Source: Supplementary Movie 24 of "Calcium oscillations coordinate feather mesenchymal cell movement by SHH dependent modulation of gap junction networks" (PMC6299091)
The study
The authors culture embryonic chicken dorsal skin, in which feather buds elongate outside the embryo, and test how calcium channels, gap junctions and Sonic hedgehog signalling relate to calcium activity and mesenchymal cell movement.

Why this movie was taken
It belongs to a group (Movies 22-27) of 4D calcium recordings of stage H&H 34 buds under channel or gap junction blockers. The caption for this file is missing, so the drug is unsure: probably nifedipine (50 µM, voltage-gated calcium channel blocker), possibly carbenoxolone (150 µM) or PMA, used against gap junctions. Virus-infected cells carry GCaMP6s (green, brighter when calcium rises) and mCherry (red, expression reference). Left: the two colours overlaid, apparently a side-on virtual section. Right: apparently the same view as a pseudocolour GCaMP6s/mCherry ratio, dark blue low, warmer colours higher. Axis directions are not labelled. The printed clock, read as h:min:s, runs from 00:00:00 to 09:08:20; the stated z-stack interval for explants is 6 min. Scale bar 50 µm.

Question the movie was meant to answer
How is calcium distributed in the bud over space and time during this treatment?

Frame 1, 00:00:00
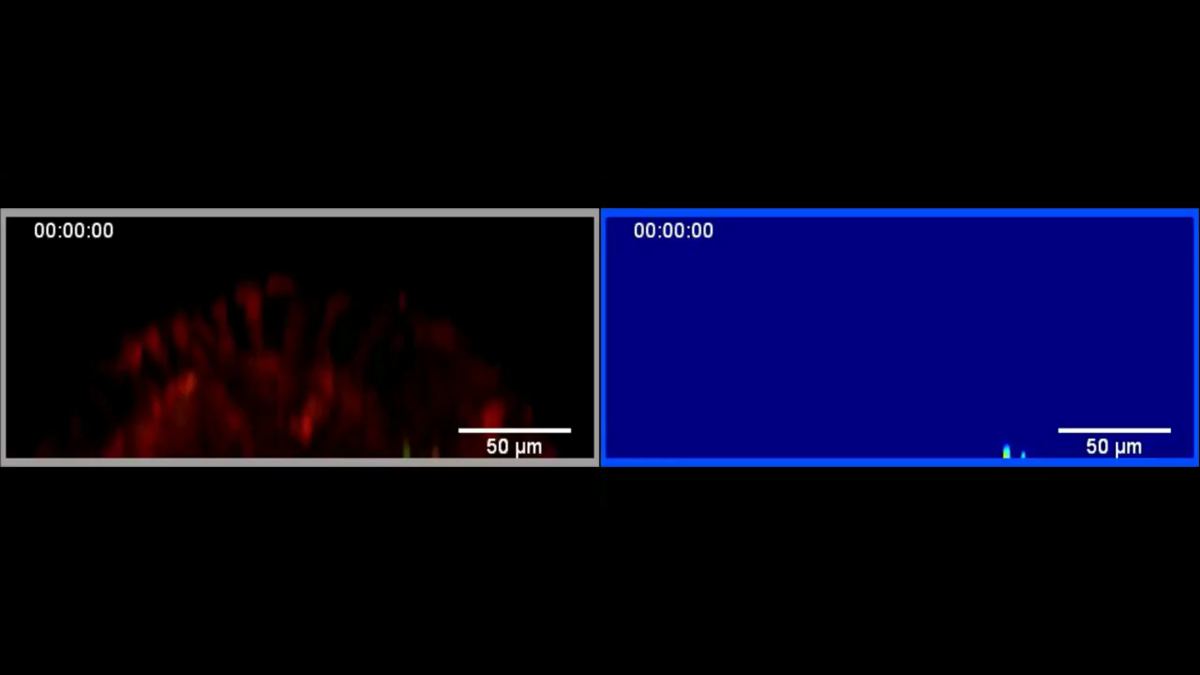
The feather bud is a dome of epithelium over a core of dermal mesenchyme. Other work on this system indicates that the bud elongates as mesenchymal cells move together, and that epithelial Sonic hedgehog promotes gap junction coupling, letting calcium oscillations synchronise across the mesenchyme. Calcium can enter through voltage-gated and other plasma membrane channels or come from internal stores, while gap junctions let neighbours share the signal. The drug, probably nifedipine, would test the need for channel entry; a gap junction blocker would instead test the sharing.

At the start, mCherry marks infected cells in both an outer arc and the core. The outer cells stand roughly perpendicular to the surface, as columnar epithelial cells would, though poorer depth resolution could exaggerate their height; the denser inner cells are probably mesenchyme. Dark gaps may be uninfected cells rather than empty space.

Calcium is low in nearly all of these cells: the ratio stays at the floor across the dome despite clear mCherry. Only two tiny spots at the deep edge read high, where weak mCherry could inflate the ratio, and one core cell shows a trace of GCaMP6s. The bud is therefore mostly quiet at this instant, but one frame cannot separate drug block from a pause between oscillations.

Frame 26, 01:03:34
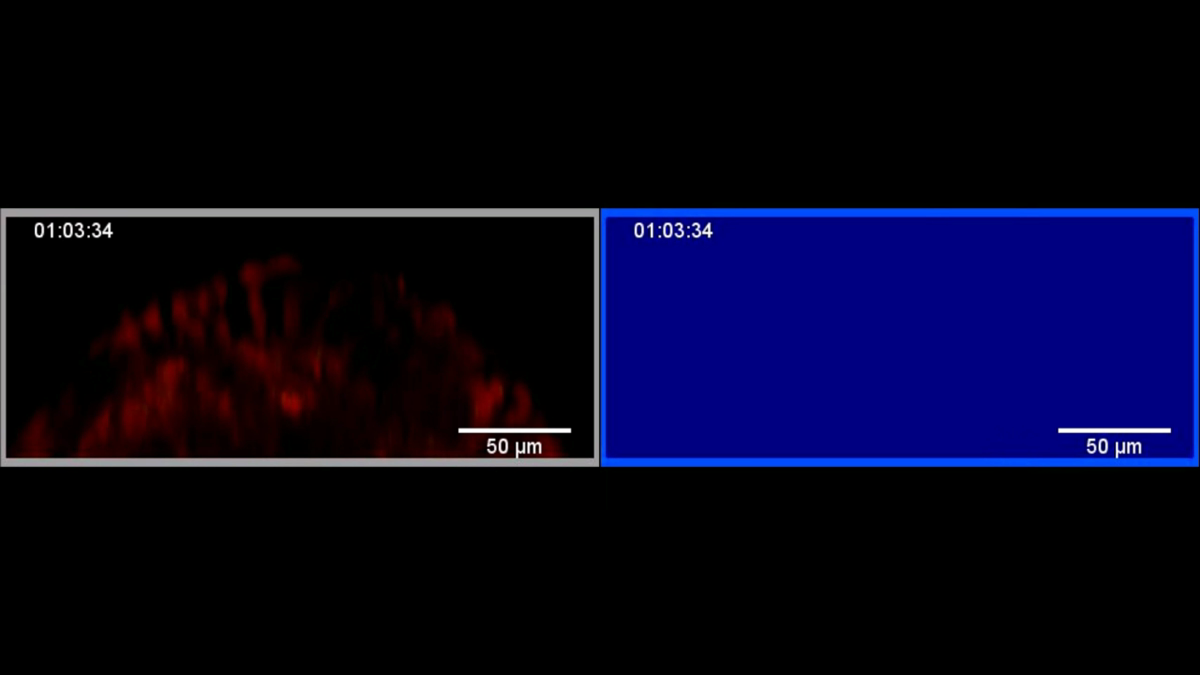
The bud's calcium stays low through this first hour, and its few brighter cells fall quiet too. The two deep spots behave differently: one weakens steadily and leaves the ratio by about 00:24, while the other comes in and out of strength, reads as high as ever at 00:24 and is gone by 00:32. Each therefore seems to end its own signal, although movement through the section could do the same. A faint GCaMP6s trace outlasts the first spot by about 15 minutes, and another tiny deep trace appears only at 00:55. The core cell's trace is gone within 8 minutes, leaving a dim one below it that never registers in the ratio. Meanwhile mCherry still marks both layers, so loss of infected cells does not explain the silence.

The first 40 minutes of quiet may not be a drug effect: an apparently untreated bud (Supplementary Movie 21) is silent then too. That bud, however, lights a band of mesenchyme from about 00:40, whereas this section does not, which would fit a block. Brief transients could fall between stacks.

The epithelium and core cells rise together by roughly 8–10 µm, at a steady pace. Because their spacing barely changes, the whole bud is probably being carried upward by drift or by tissue below, rather than elongating through rearrangement of its mesenchyme.

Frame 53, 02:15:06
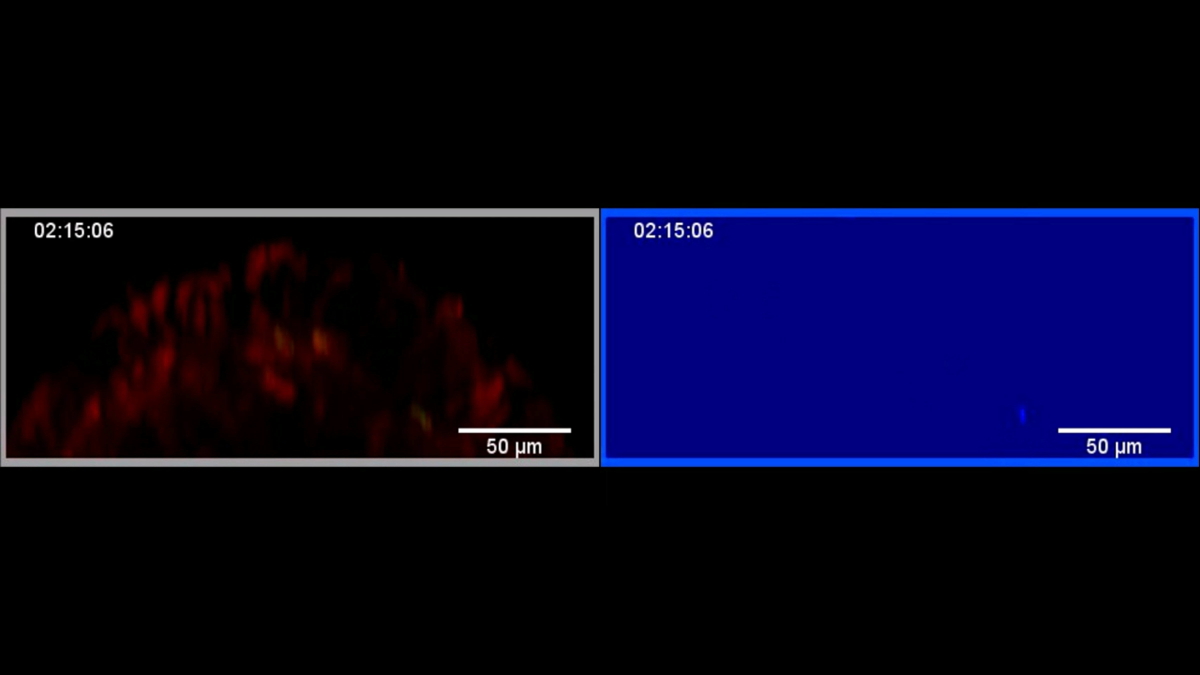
The bud is still mostly quiet, but a few cells now raise calcium, each group with its own timing. On one flank, a deep cell or an adjoining pair shows GCaMP6s by 01:11 and registers in the ratio by 01:19, then weakens but persists at 02:15. Core cells beneath the apex also hold a faint GCaMP6s trace from about 01:27, essentially below the ratio floor, while slender core profiles clear it briefly at 01:35–01:51 and at 02:07.

At 01:51 one epithelial cell saturates the ratio, and a second epithelial site, roughly 27 µm down the same flank, rises in the same stack; both are back at the floor 8 minutes later. A volume view of apparently this bud (Supplementary Movie 22) shows the second site to be the edge of a patch of several epithelial cells, all lit at the same height. The flash was therefore shared by a small group, although mCherry-marked cells between the two sites stayed quiet. The bright signal fills only about 9 µm of depth and is sharply cut off, so it probably lasted just a few optical planes, much less than a stack; a rounded cell could look similar. A shared trigger, local stress or cell-to-cell spread could each cause it.

Some cells can therefore still generate calcium signals, from stores or remaining entry. The dome keeps rising by roughly 4–10 µm with both layers moving together, so carriage or drift still fits.

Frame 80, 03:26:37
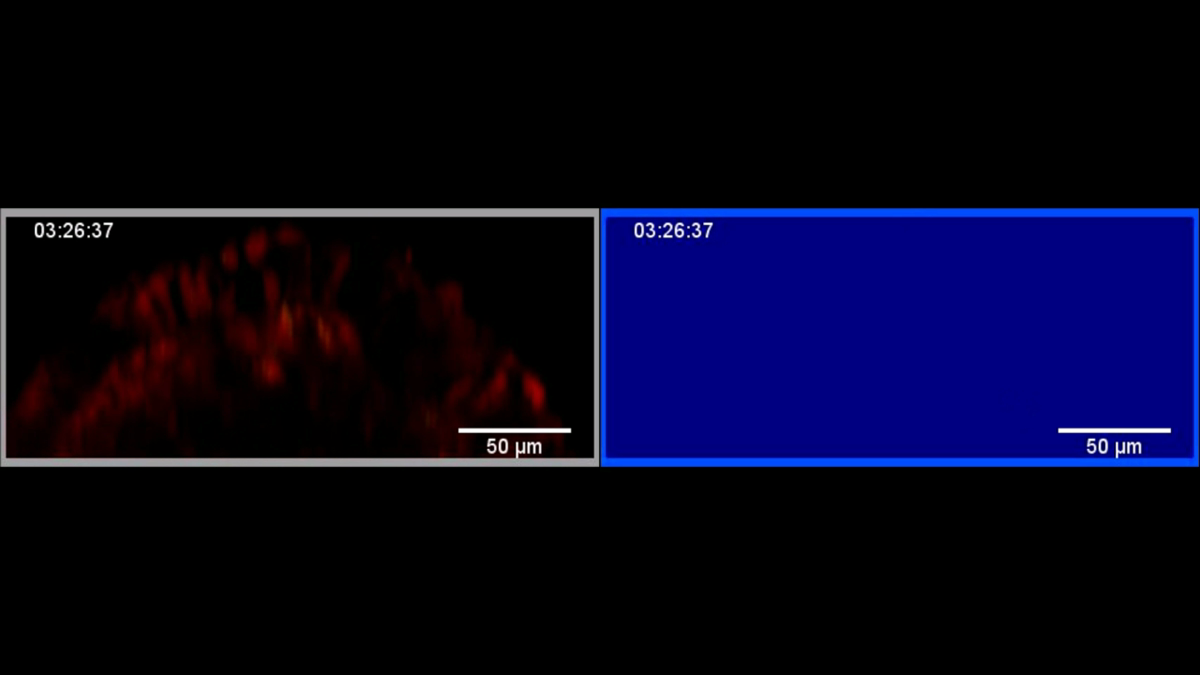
This section of the bud settles back into near silence, as the last cell with a clear calcium signal shuts off. The deep flank cell keeps signalling to about 02:47, its ratio peaking near 02:31, dipping near 02:39 and partly recovering, then drops below the floor by 02:54. Its GCaMP6s trace does not stop at once but dwindles through about 03:20, with mCherry still around it, so calcium probably falls in the cell, although partial exit from the section remains possible. Such a prolonged, uneven rise is unlike a single brief spike; repeated store release or leak could produce it.

Beneath the apex, the core cells keep a faint, fluctuating GCaMP6s trace throughout. One barely registers in the ratio at 02:23, then both stay below the floor. They probably hold calcium slightly above their neighbours, with no visible spread to the mCherry-marked cells around them. That fits either reduced entry or reduced coupling, so the drug remains unresolved.

Epithelium and core rise a further 4–7 µm or so together, still favouring carriage or drift. Individual cells shift and change outline, which could be local rearrangement or movement through the section.

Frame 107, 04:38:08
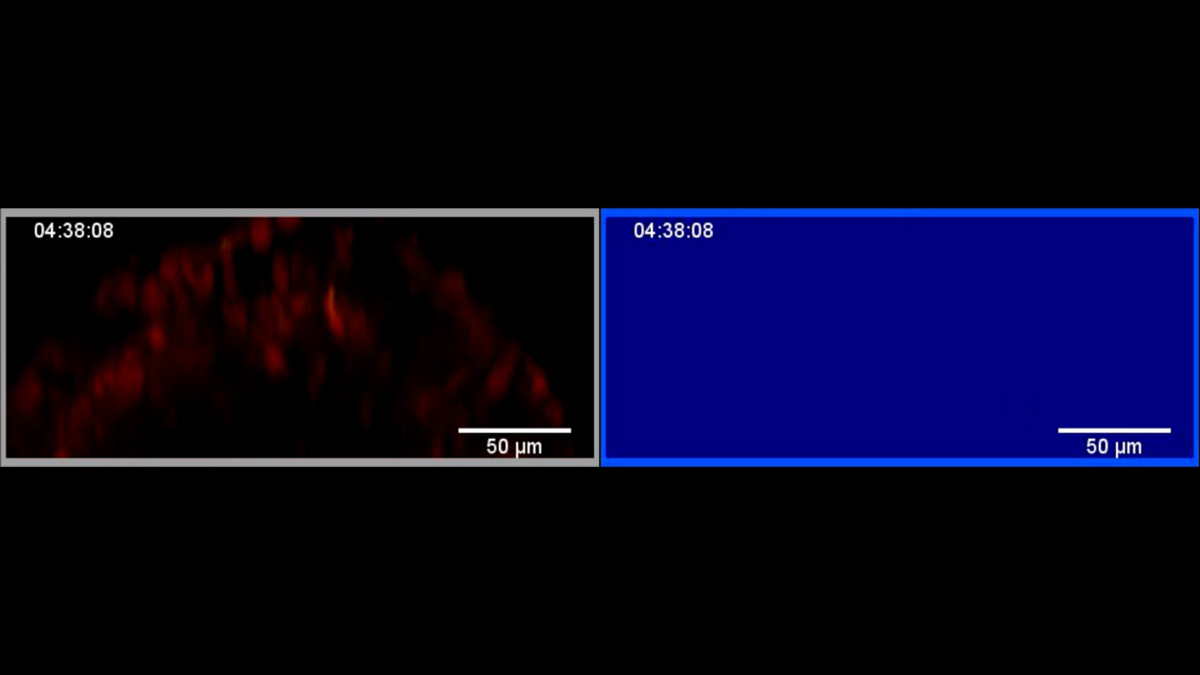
This section stays below the ratio floor for another 70 minutes, and its two faintly active core cells now diverge. The first loses its GCaMP6s trace gradually, with little left by 04:22. The second keeps its trace throughout, strongest from about 03:58 and still evident at 04:38. Neither registers in the ratio, so their calcium is at most slightly raised. A deep flank cell, probably the earlier signaller, shows a weak GCaMP6s trace between about 03:34 and 03:58, also below the ratio floor. That hints at residual leak or store release, without recruitment of neighbours. The quiet belongs to this plane more than to the whole bud: the volume view (Supplementary Movie 22) shows a few cells active elsewhere by 04:38.

Mostly silent cells do not tell the two drug classes apart. In endothelium the gap junction blocker carbenoxolone also suppresses calcium release from stores (PMC9328419), so it too could quieten single cells.

The second core cell appears longer and brighter in mCherry, its upper end reaching toward the epithelium. It may be extending or turning into this section. Apical epithelium rises roughly 4 µm and the section as a whole roughly 5–8 µm, so carriage or drift still dominates, with room for local rearrangement.

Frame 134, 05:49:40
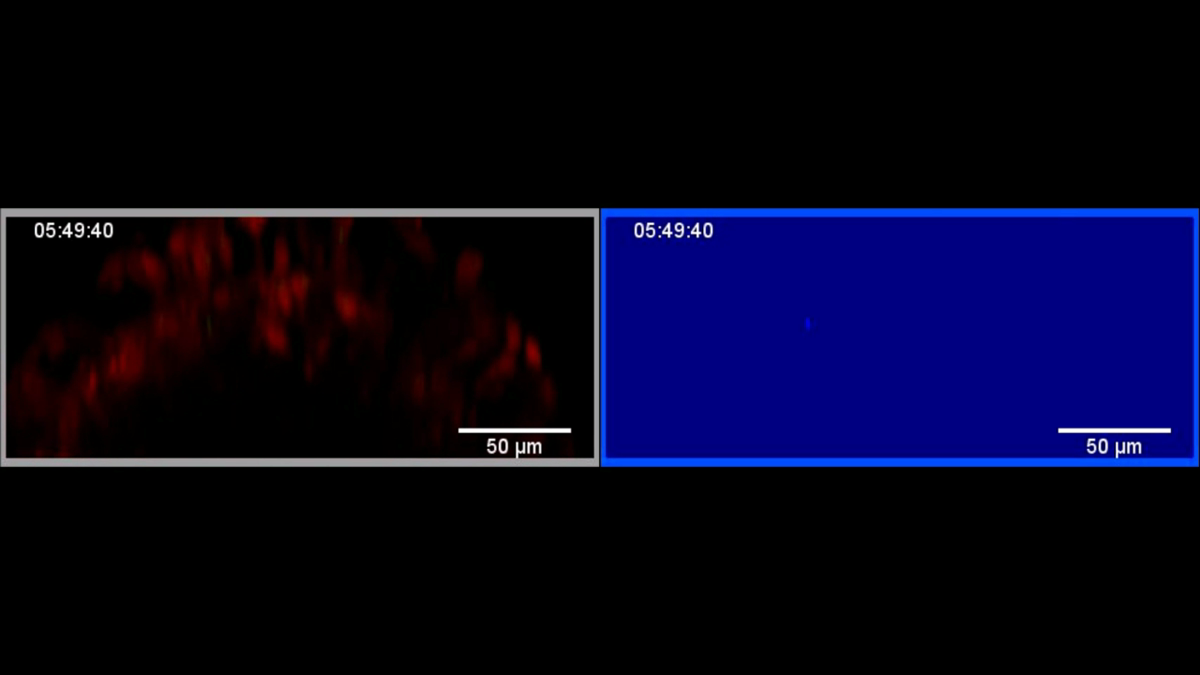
This section remains almost silent for another 71 minutes, then one spot raises calcium without visible recruitment. A thin GCaMP6s streak appears at 05:49 near the epithelium–core boundary, absent 8 minutes earlier, and just clears the ratio floor. It could be a slender process or cell edge releasing stored calcium, but weak mCherry there may inflate the ratio, and one stack cannot give its duration.

The second core cell keeps its GCaMP6s trace to about 05:01, dims by 05:09, recovers briefly at 05:17 and is nearly gone by 05:49. Its elongated upper end also disappears, leaving a shorter mCherry profile, so it probably retracted or turned out of section; shape and signal loss may share that cause. Other cells flicker below the ratio floor: the first core site returns at 05:17, one apical epithelial cell fades by about 05:09 while another shows traces at 04:54 and from 05:17, and the deep flank site reappears at 04:54 and 05:33–05:41. Each has its own timing, so low-level calcium handling continues without coordination across the tissue.

Tissue across the section rises by roughly 7–9 µm. Bulk carriage still fits, with local rearrangement possible; calcium silence evidently does not stop tissue displacement.

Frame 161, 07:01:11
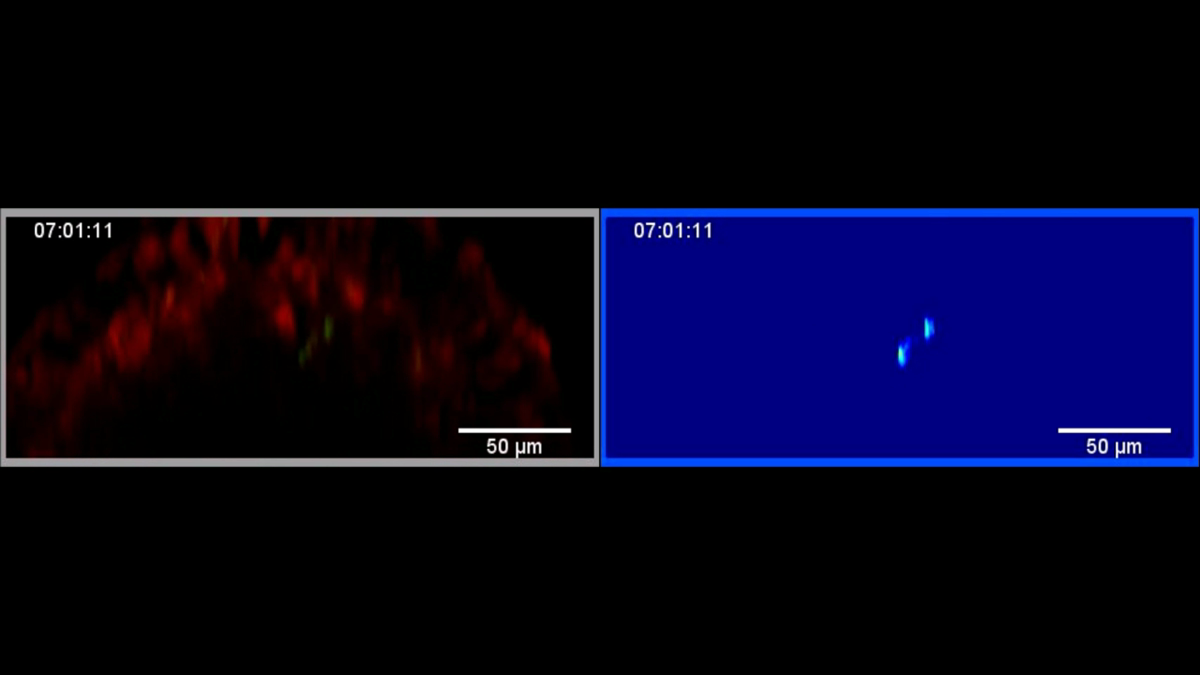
Two sites deep in the core, beneath the apex, now raise calcium in the clearest joint signal in this section so far, while nearly everything else stays silent. The upper site registers weakly at 06:21. By 06:29 it is strong and the lower site, roughly 16 µm away, has joined; both then hold a fluctuating plateau to 07:01, when a chain of faint signal reaches between them. Each already had its own mCherry profile at 06:13, which favours two cells, though two ends of one slender cell are possible. The volume view (Supplementary Movie 22) shows a third, brighter cell nearby but outside this plane, lighting by 06:29 as well. Neighbouring mesenchymal cells may therefore be sharing a signal, which would weaken the case for full uncoupling, but a common trigger fits too. A rise within a stack or two, then half an hour of raised calcium, suggests sustained store release, residual entry or cell stress rather than a brief spike. Weak mCherry probably exaggerates the ratio.

The boundary streak is gone by 05:57, so it was brief or left the section. Near that boundary a cell holds an intermittent GCaMP6s trace below the ratio floor from 06:13, and on the opposite flank the deep flank site, probably the earlier signaller carried upward, shows another.

Tissue across the section rises about 5–8 µm, still consistent with carriage.

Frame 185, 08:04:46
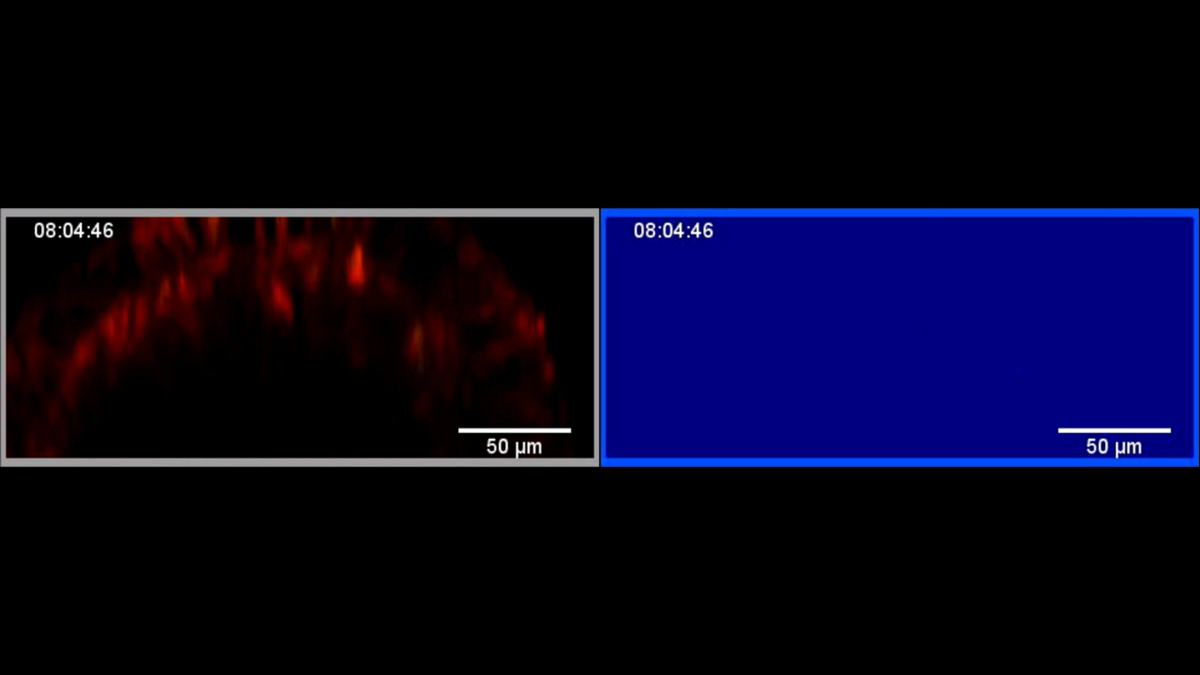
The two deep core sites fall out of step and then go silent, ending a joint signal of about 40 minutes. The upper peaks at 07:09, with faint links still reaching toward the lower; by 07:17 the upper is essentially at the ratio floor, but the lower still registers strongly and holds on to about 07:25. Weak flickers then alternate, upper at 07:32 and 07:48 and lower at 07:40, and neither registers by 08:04. Calcium normally evens out within one cell far faster than this, so two separate cells now seem likelier than two ends of one. Loose coupling could still have linked them earlier, but movement through the section could also mimic the divergence. Intermittent store release or residual entry could power the flickers; the drug stays unresolved.

A cell on each flank keeps a GCaMP6s trace below the ratio floor, waxing and waning on its own schedule: the one near the earlier streak is strongest around 07:09–07:17, the opposite one around 07:48. Neither visibly recruits neighbours.

Two bright core cells beneath the apex rise by roughly 6–10 µm, like the tissue around them. One also becomes brighter in mCherry and more upright, probably reorienting or turning into section. Displacement thus continues through the silence, with carriage plus local rearrangement plausible.

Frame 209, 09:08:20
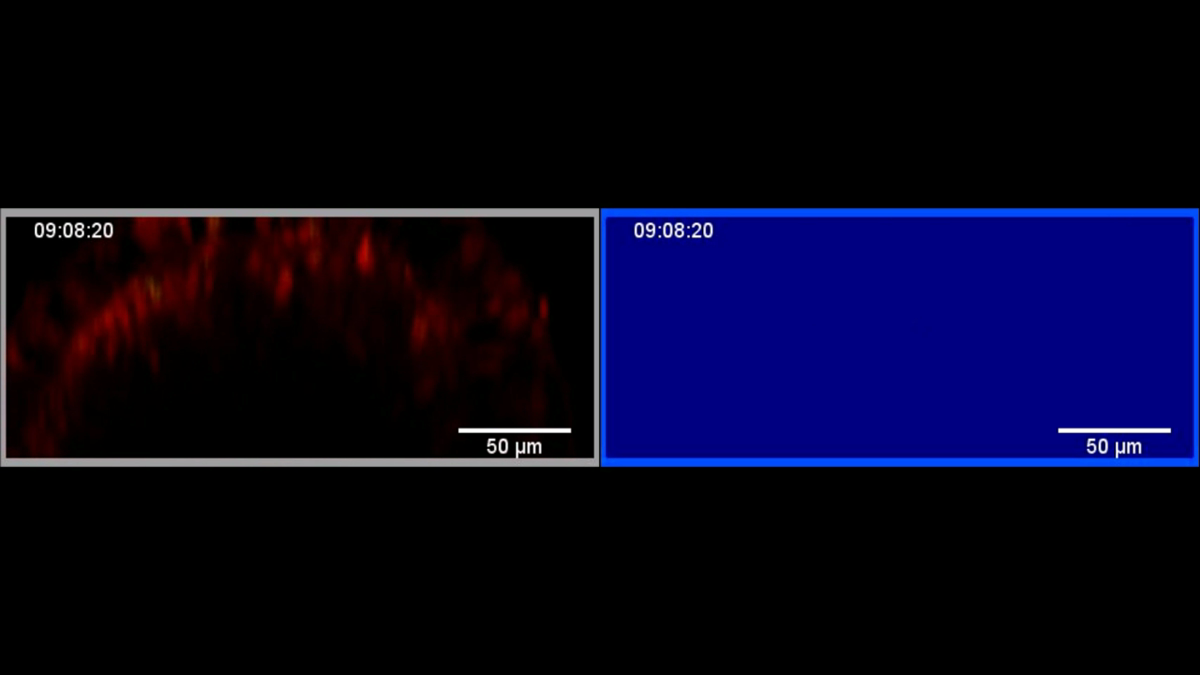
This section ends the recording in calcium silence: no cell clears the ratio floor over this last hour, and the two deep core sites do not restart. The whole bud is not silent, however, because the volume view (Supplementary Movie 22) shows two cells still active elsewhere at 09:08. Here, the deep flank cell's GCaMP6s trace fluctuates, dipping slightly at 08:12, climbing to its clearest at 09:00 and lost by 09:08, with mCherry still there. Low, intermittent store release or residual entry could do this. On the opposite flank, cells near the epithelium–core boundary show faint traces at 08:12 and again from 08:52, clearest at 09:08, without visible spread.

One core cell beneath the apex swings its long axis from one tilt to the other, rounding up midway, as it rises about 7 µm. Its neighbour keeps a tapered upper end and rises about 5 µm. Cell reorientation is likely, on top of carriage, though turning through the section could contribute.

Across nine hours, this mesenchyme never forms the broad active band of the apparently untreated bud in Supplementary Movie 21. Coordinated calcium activity is missing here, but blocked entry and lost coupling could both remove it, so the drug and its effect on elongation remain unresolved.

